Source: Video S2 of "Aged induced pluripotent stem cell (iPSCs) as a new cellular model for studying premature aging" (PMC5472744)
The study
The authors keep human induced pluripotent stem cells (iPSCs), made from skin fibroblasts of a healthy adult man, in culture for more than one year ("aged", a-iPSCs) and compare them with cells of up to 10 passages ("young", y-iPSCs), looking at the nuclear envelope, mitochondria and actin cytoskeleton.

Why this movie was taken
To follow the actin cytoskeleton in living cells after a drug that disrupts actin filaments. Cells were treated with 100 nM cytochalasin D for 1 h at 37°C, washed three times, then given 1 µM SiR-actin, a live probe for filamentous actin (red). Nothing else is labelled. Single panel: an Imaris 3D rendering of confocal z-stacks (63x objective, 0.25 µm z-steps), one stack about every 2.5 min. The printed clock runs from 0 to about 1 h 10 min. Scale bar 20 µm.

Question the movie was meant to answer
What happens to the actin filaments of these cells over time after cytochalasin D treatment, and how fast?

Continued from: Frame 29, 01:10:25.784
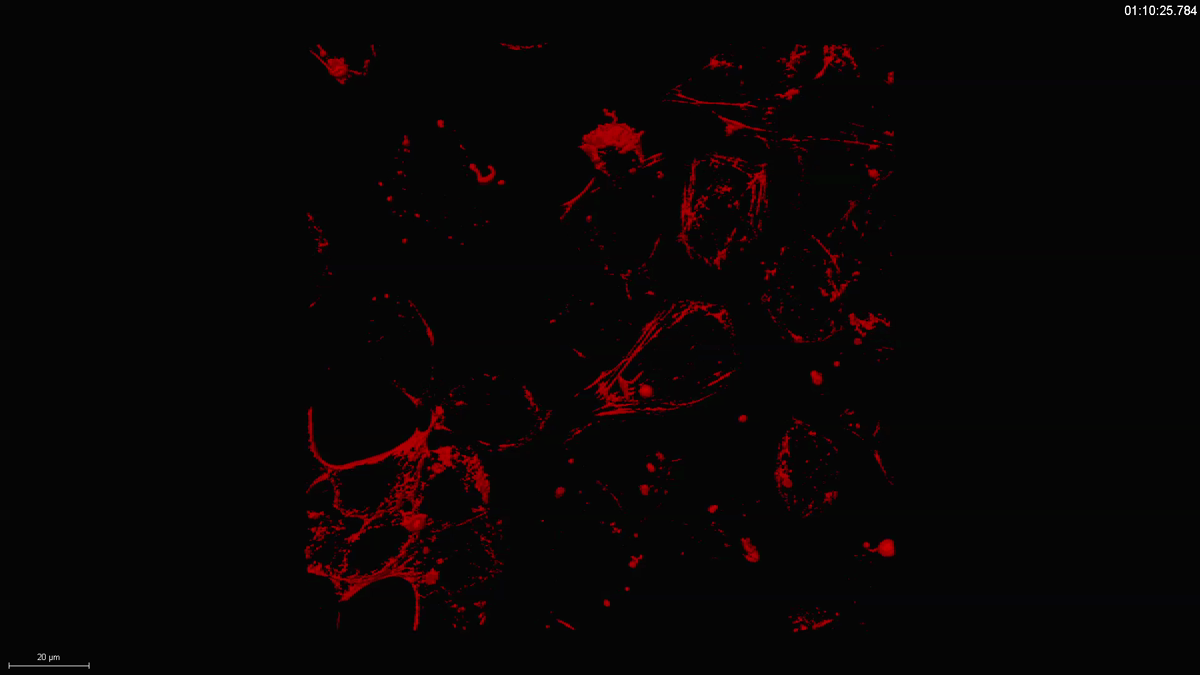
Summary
Cells maintain their actin cortex, junctional belts and stress fibres by balancing filament growth, disassembly and myosin tension. Cytochalasin D caps barbed ends and upsets that balance, and washout can let elongation resume. At 0 min these cells show mainly foci, short rods and one broken arc. Linear bundles appear from about 3 min, but many fade by 20 min, when detected F-actin is lowest, while the lower-left band strengthens. Fibres increase again from 23 to 40 min, some meeting at shared nodes, and cell-scale outlines emerge at 43-48 min. One ring closes by 55 min, rounds and tightens by 60-63 min, then thins open on one side into a dense crescent. By 63-70 min several neighbouring cells have outlines, and the central array becomes one cell's rounded border. Bundles probably last where they are anchored and under tension, since unsupported fibres come and go. Foci and the hooked rod remain at 70 min, and some borders are still broken, so recovery is substantial but incomplete.

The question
The movie answers this partly. Fragmented F-actin gives way to linear bundles within 3-10 min of recording and cell-scale outlines by about 45 min, without full recovery by 70 min. Detected F-actin area hardly changes for 20 min, then rises to about three times its starting value, passing half of that gain near 43 min. In other cells, washout of a different actin drug, latrunculin A, let filaments grow from nodes within 2-3 min and form bundles by about 13 min (PMC5070803). In the companion movie, most likely the young cells, many outlines are present from the first stack, and F-actin area rises about sixfold, passing half of its gain near 20 min. This fits slower, patchier recovery here, but it is one field per culture, labels are inferred, and cell density and rendering settings may differ. The companion's steady brightening of existing outlines could also be dye uptake. Neither movie shows the network before the drug or its collapse, the probe can stabilise filaments, and focus affects thin fibres, most clearly at 35 min. An ageing effect is therefore suggested, not shown.

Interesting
1. The upper-central ring rounds from about 20 to 16 µm, its opening shrinks, and it then becomes a dense crescent (53-70 min). Myosin may be contracting one cell's cortex until it gives way on one side, but tilt or a dying cell is possible. Confidence: low to moderate. Test with a membrane marker, a myosin reporter and ROCK inhibition.

2. The hooked rod bends yet survives, while puncta around it stay in a rough oval from 20 to 70 min without joining. This cell, if the oval is one, may recover slowly because its actin is held in stable aggregates. Persistence is clear; the explanation is a guess. Test turnover by FRAP of tagged actin, with and without SiR-actin.

3. Two smooth arcs in the lower-left group curve inward beside actin-poor spaces by 70 min. They may be contractile cables along free edges, strung between adhesions, like the thick edge bands in the companion movie. Cells with little detectable actin could instead fill those spaces. Confidence: low to moderate. Test by labelling membrane and paxillin, then cutting the arcs with a laser and measuring recoil.

